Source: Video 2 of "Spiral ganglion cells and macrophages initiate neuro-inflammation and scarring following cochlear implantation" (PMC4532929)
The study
The authors model electrode insertion trauma (EIT) by pushing a monofilament into the cochlea, in neonatal rat explants and in adult mice, and study inflammation and wound healing. In vitro groups are undamaged control, EIT, and EIT plus dexamethasone.

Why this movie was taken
It is the raw image sequence, without tracking overlays, for the undamaged control group. A cultured explant (organ of Corti with lateral wall) from a 3-4 day old Sprague Dawley rat is exposed to monocyte-enriched leukocytes from rat pup spleen, labelled with QTracker 655 (presumably the red signal; the grey image is presumably transmitted light). Single panel, 20x confocal, one image every 15 s for 20 min (80 frames). No clock or scale bar is printed; the text's four 320 x 320 µm quadrants imply a field of about 640 µm. The group is taken from the caption and file number; no label in the frames confirms it. Individual tissue parts are not labelled.

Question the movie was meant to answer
How do leukocytes move and contact each other and the tissue when placed with an undamaged cochlear explant?

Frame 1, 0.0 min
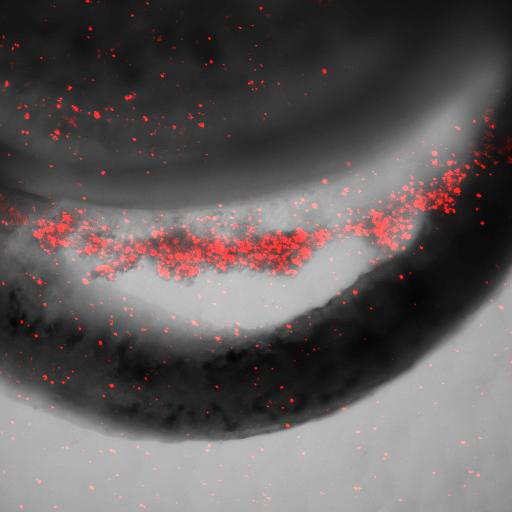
This explant pairs two living parts: a curved piece of neonatal cochlea and spleen leukocytes added from outside, enriched for monocytes but not pure. The thick outer arc is probably the lateral wall (spiral ligament and stria vascularis), and the tissue inside the curve probably carries the organ of Corti, with a thin, translucent gap between them. QTracker nanocrystals sit inside the leukocytes, so the signal reports where labelled cells, or their debris, are, not whether they are activated. In injured tissues generally, chemokines and danger signals from stressed cells recruit monocytes, which crawl by actin-driven protrusion and adhere through integrins. The control asks how much movement and contact occurs without monofilament trauma, though dissection itself may leave some injury signal.

Already the leukocytes are very unevenly spread. Hundreds crowd into a ragged, nearly continuous band in the gap, touching one another in clumps, with part of the gap toward the outer wall almost empty. Far fewer lie singly over the two tissue masses and the surrounding dish. This crowding could reflect attraction or cell-cell adhesion, but the cells may simply have settled into the trough when added; one frame cannot separate these. Whether they crawl, swap partners or stay put is what the coming minutes will test.

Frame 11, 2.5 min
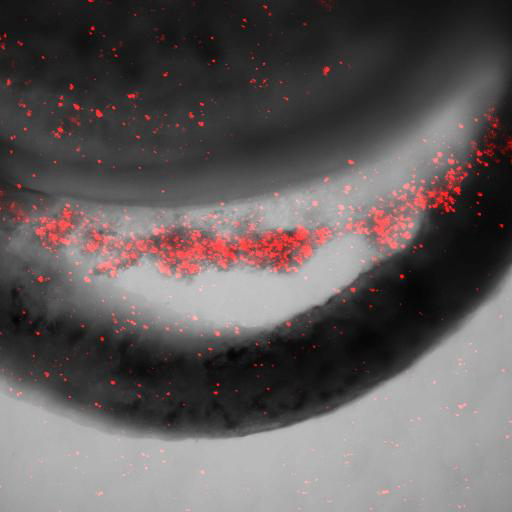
Most of the packed leukocytes stay where they are: over 2.5 min the band in the gap keeps its ragged outline and clumps, with no stream of cells crossing the almost empty strip toward the outer wall. Most isolated cells on the tissue also hold their places, apart from a shift of about 3 µm that they share with the band, which suggests slight drift of the explant or stage. Adhesion or crowding probably holds them.

A few cells on the gap side do move on their own. One slides about 50 µm over the inner tissue in 2 min; another shifts about 15 µm there, and a third about 17 µm along the band's edge. The slower two keep a pace that crawling could produce, but all three head roughly the same way, so slow flow along the surface could also push them.

The sparse signals over the dish, and some over the outer tissue, appear, vanish or change place within tens of seconds, more as suspended cells or debris in the medium would. A few more labelled cells show at the narrow end of the gap, but a small focus change could reveal them too. So far, nothing here demonstrates recruitment.

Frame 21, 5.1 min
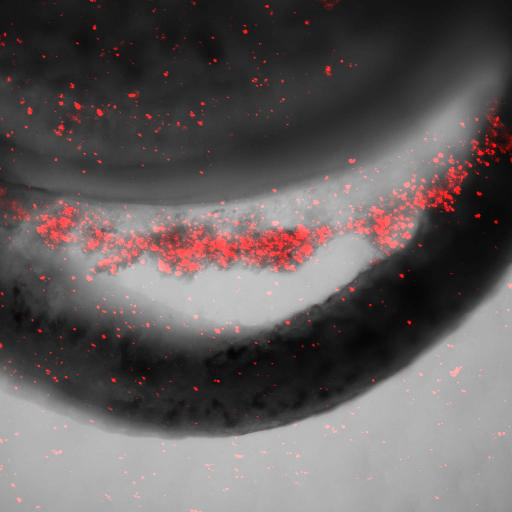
Most settled leukocytes remain held in place, but one newcomer creeps over the inner tissue and touches a settled cell. It first appeared there just before 2.5 min, drew alongside a fainter cell, overlapped it from about 3.0 to 4.8 min, and is now sliding past. Its 6-7 µm/min is just below the 9-17 µm/min reported for monocytes patrolling small vessels (PMC5742122), so crawling is possible, and so is rolling or drag by slow flow. The neighbour does not follow, so the touch formed no lasting pair.

The packed band keeps the same clumps and ragged margin, and most recognisable single cells keep their spacing, apart from a shared drift of about 2-3 µm. Adhesion, crowding or poor viability could each explain their immobility, and the nanocrystal signal cannot separate them. Small shape changes or partner exchange inside the crowd would also be hard to resolve.

The loose population keeps turning over. Labelled cells or debris come and go over the dish and outer tissue, and the lone signal now in the open gap has no visible track leading from the band, so it was probably carried there by the medium.

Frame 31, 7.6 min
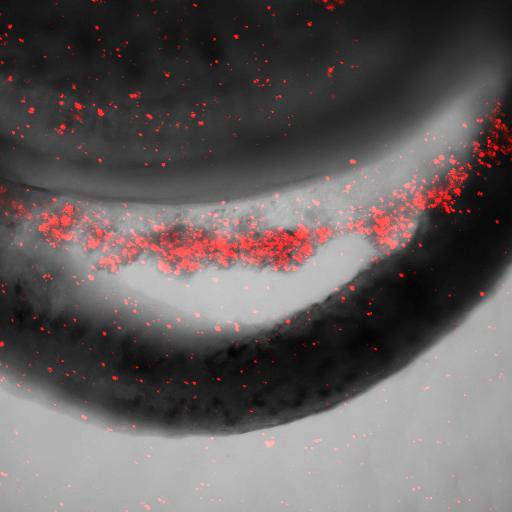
The medium is carrying the loose leukocytes past the explant, while most settled ones stay put. One labelled clump can now be followed over the dish: it travels parallel to the outer edge of the tissue for about 250 µm in 2.5 min, close to 100 µm/min and nearly constant. That far exceeds monocyte crawling, and it neither turns toward the tissue nor stops there, so convection in the dish is the best explanation. This strengthens the earlier reading that the shifting signals are suspended cells or debris, and similar transport could supply the few signals in the open gap.

The newcomer on the inner tissue has left its partner and creeps on for about 15 µm, at 5-7 µm/min, and a touching pair nearby edges along more slowly. Their pace fits crawling or slow flow near the surface. The other settled cells no longer share one drift: those on the outer tissue shift about 2-3 µm toward the gap, while those on the inner tissue and in the band's centre shift less and in other directions, so the tissue itself is probably starting to deform or tilt. With passive transport this strong, a new cell on the tissue would not by itself indicate chemotaxis.

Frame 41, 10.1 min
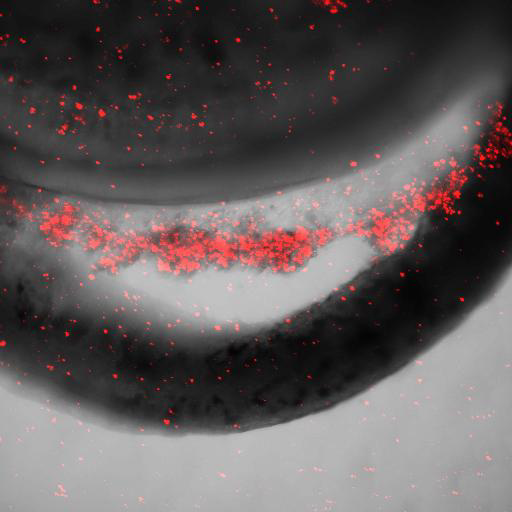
The flow now carries leukocytes over the explant itself, and one clump is nearly coming to rest there. The clump followed earlier bends inward across the outer tissue margin, slowing from about 95 to 15 µm/min, and ends just inside the edge. Its smooth slowing could come from sluggish flow near the tissue surface, from settling or from early adhesion. It need not be chemotaxis, and attachment is unproven while it still creeps. A second labelled signal along the margin follows a similar inward path but keeps going at 40-50 µm/min, too fast for monocyte crawling. A third inches about 27 µm along the opposite flank, a pace that could be slow flow or crawling.

On the inner tissue one cell does arrest. The newcomer that brushed past a settled cell slows from 7 to about 1 µm/min and stops, as a cell would on firm adhesion or on lodging in the surface. A group of labelled cells also sharpens at the inner tissue's far edge; a faint blur was already there, so it is probably coming into focus.

The packed band keeps its clumps. The outer tissue still shifts toward the gap while the farther inner tissue moves the opposite way, so the explant's two parts are drawing together slightly.

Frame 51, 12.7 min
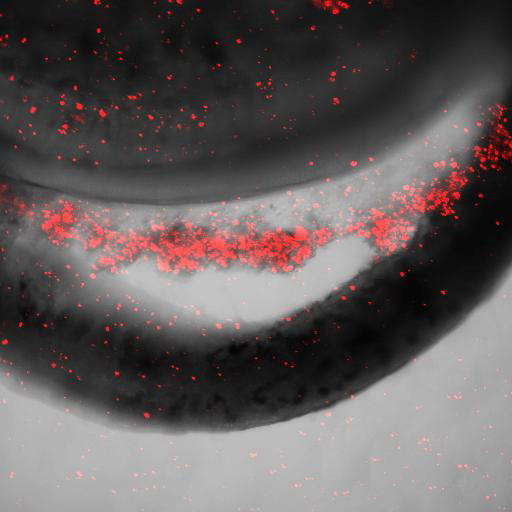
The loose leukocytes are still being carried over the outer tissue, while the cell that stopped on the inner tissue stays there. The clump inside the outer tissue margin has not come to rest: it creeps another 27 µm or so, at about 11-13 µm/min and then nearer 8, sliding mostly along the margin rather than deeper into the tissue. That pace alone could fit a crawling leukocyte. However, the signal on the opposite flank, about 400 µm away, covers nearly the same distance in the same direction. Two independently crawling cells would rarely match like that, so slow flow close to the tissue probably moves both, with weak adhesion or surface drag holding them back.

At the inner tissue's margin, another cell creeps about 9 µm toward a bright settled one, slowly enough for crawling. The touching pair farther in has halted beside a small settled cluster. The arrested newcomer now moves less than 1 µm/min, with its tissue.

Over the dish and the outer side of the gap, small signals keep turning over without building up. The packed band keeps its clumps. Capture therefore happens for a few cells, but nothing yet shows strong recruitment.

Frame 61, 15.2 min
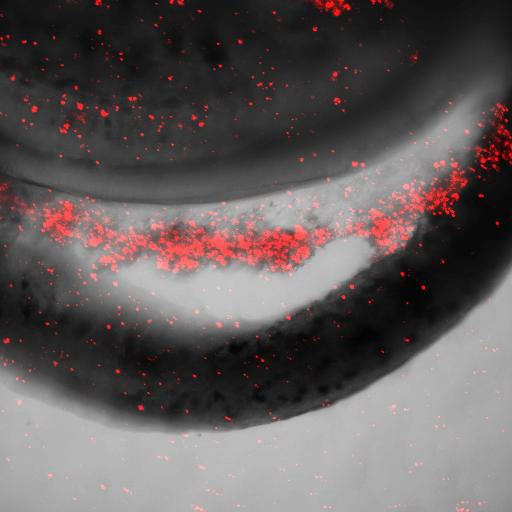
The clump on the outer tissue is being slowed further, as early attachment or rising drag would do, but it has not been captured. It moves only about 11 µm in 2.5 min: roughly 8 µm/min at first, then near 3 µm/min with an almost complete pause, before creeping on slightly inward. The signal on the opposite flank covers about 25 µm, so the matched speeds did not last. A fainter signal beside it creeps about 21 µm the same way, so slow flow probably carries those two, with the clump held more strongly. The clump's present pace also fits leukocyte crawling, and this resolution shows no protrusions that would decide.

Some contacts on the inner tissue now look like slow approach. The cell at its margin has closed in on the bright settled cell and almost touches it, at about 5 µm/min. Near the field edge another, still for the previous two minutes, sets off at 5-6 µm/min, while its neighbour barely moves; starting from rest favours active crawling, though a detached cell could be dragged.

Contacts by loose cells on the outer tissue are brief: a labelled signal appears beside a settled cell and is gone half a minute later, perhaps only overlapping at another depth. The packed band keeps its clumps.

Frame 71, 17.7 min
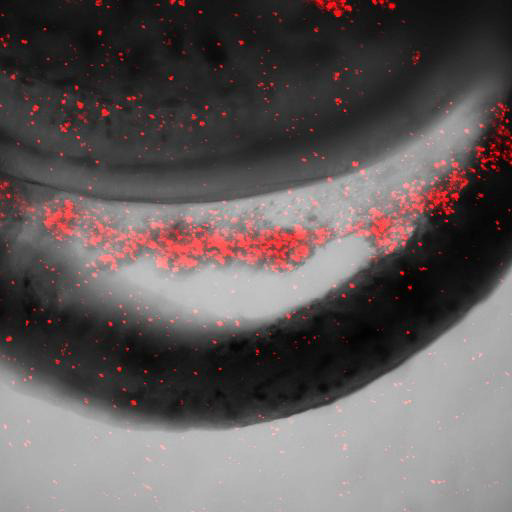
The clump near the outer tissue margin is now moving in stops and starts, as a weakly held cell group would. It covers about 11 µm in 2.5 min, in short steps of 3-5 µm separated by pauses, one lasting close to a minute. It has therefore not kept slowing toward arrest. Drag from the medium could be repeatedly stretching and breaking weak contacts, but leukocyte crawling can also be intermittent. The signal on the opposite flank creeps about 17 µm in the same direction, and its faint companion about 14 µm. Both slow together, which supports a shared flow there.

On the inner tissue two slow cells meet settled ones. The cell at the margin touches the bright settled cell for roughly 1.5-2 min, slides round it and moves off toward the gap, so this contact did not hold it. The one near the field edge passes one settled cell and ends against a larger one after about 18 µm. Both fit crawling with brief sampling contacts, as leukocytes make elsewhere, but rolling in slow flow is not excluded.

Another labelled cell or fragment appears close beside the clump and is gone within half a minute. Most settled cells and the packed band keep their arrangement as the outer tissue edges toward the gap.

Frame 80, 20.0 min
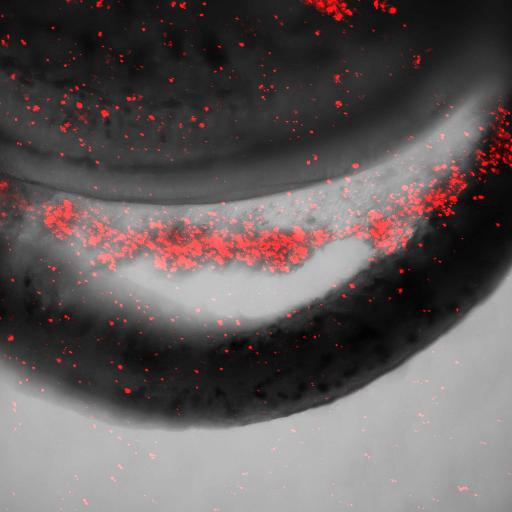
The clump on the outer tissue picks up speed again, so it ends the movie still uncaptured. It covers about 17 µm, compared with 11 µm before, at about 6 µm/min for the first minute and then nearly 9, now mostly inward; the tissue's own shift explains only a few micrometres of that. The signal on the opposite flank does the reverse, creeping about 9 µm in the first minute and then only 5-6, while its faint companion covers about 9 µm in all. The clump's mismatch with them weakens the idea that one steady flow moves everything. Local eddies, weak contacts breaking at different times, or crawling could explain it, and the label cannot decide among them.

On the inner tissue, the cell near the field edge is still beside the larger settled cell it reached, more than two minutes on. The one that slid round its partner at the margin has moved on into the gap, about 20 µm away. The cell that arrested earlier has kept its place.

Most packed leukocytes and single cells keep their neighbours to the end. Over 20 min, this control shows many standing contacts, brief passing ones, and a few cells that creep, touch others and sometimes stop. Poor viability of the immobile majority remains possible.

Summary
The movie pairs a neonatal cochlear explant with labelled leukocytes in three states: settled, slowly creeping and carried by the medium. From 0 min, hundreds lie packed in the gap between the two tissue masses. They keep their broad clumps to 20 min, which fits adhesion, crowding or poor viability. A few cells creep over the inner tissue and the band's edge at several micrometres per minute, touch settled cells, and then stop or move on. Loose cells or debris turn over throughout. One clump crossed the dish at about 100 µm/min between 5.1 and 7.6 min, far faster than monocytes crawl. It slowed inside the outer tissue margin by 10.1 min, then crept in stops and starts, uncaptured at 20 min.

The tissue also moves. Settled cells on the outer tissue shifted roughly 15-25 µm, mostly toward the gap, while those on the inner tissue shifted about 10-20 µm in other directions. The explant therefore deformed, tilted or partly rotated, carrying its cells. Labelled cells also became more visible at the gap's narrow end and in the inner tissue at the field edge. Distances assume a field of about 640 µm.

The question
The movie answers partly. In this control, most trackable leukocytes stay with their neighbours: only about 2% of tracked cells moved more than 8 µm relative to them in 2.5 min, and loose cells that cross faster are not counted. Contacts are long-lasting within the packed band. Elsewhere a newcomer overlapped a settled cell for almost 2 min, crept past and arrested on the inner tissue by 9-10 min; another touched a settled cell for about 1.5-2 min around 16 min and moved on; a third reached a larger cell by 17.7 min and stayed beside it. Their 4-7 µm/min is slightly below patrolling monocytes in small vessels (9-17 µm/min, PMC5742122), so crawling is possible, but most headed roughly the way the medium flows. I saw no organised migration across the open gap. The increase at the narrow end and field edge leaves local recruitment undecided, contacts inside the crowd cannot be resolved, and overlap may mimic touching. In the paper's EIT sequence the trackable cells also mostly hold place (under 1% moved that far), so these single sequences give no sign that trauma sets settled cells moving. One explant per group cannot test this.

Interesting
1. The outer tissue moves toward the inner tissue by roughly 15-18 µm, while the inner margin stays almost still. This could be contraction or relaxation after dissection, or tilting; parts of the explant sharpen while part of the outer margin blurs, so tilt or a focus change contributes. I am fairly sure of the relative movement, unsure of its cause. Test with tissue landmarks in z-stacks, with and without a myosin inhibitor. Leukocyte tracks should be corrected for it locally.

2. Labelled cells increase at the gap's narrow end (mostly by about 7.6 min) and at the far edge of the inner tissue (throughout). This could be recruitment, settling or aggregation, but both groups emerge from a blur and sharpen nearly in place. I favour focus and movement, with moderate confidence. Test with wider z-stacks, viability dye and inert beads of similar size.

3. A few single cells and one clump creep at similar speeds. The clump covers about 60 µm along and into the outer margin after 10.1 min. On the opposite flank two signals creep and slow together, which favours flow. On the inner tissue, near the field edge, one cell rests, then sets off after 12.7 min while its neighbour stays, which favours crawling. I am confident of the movements, not the mechanism. Test with integrin blockade, actin inhibition, killed cells and a still-medium control.

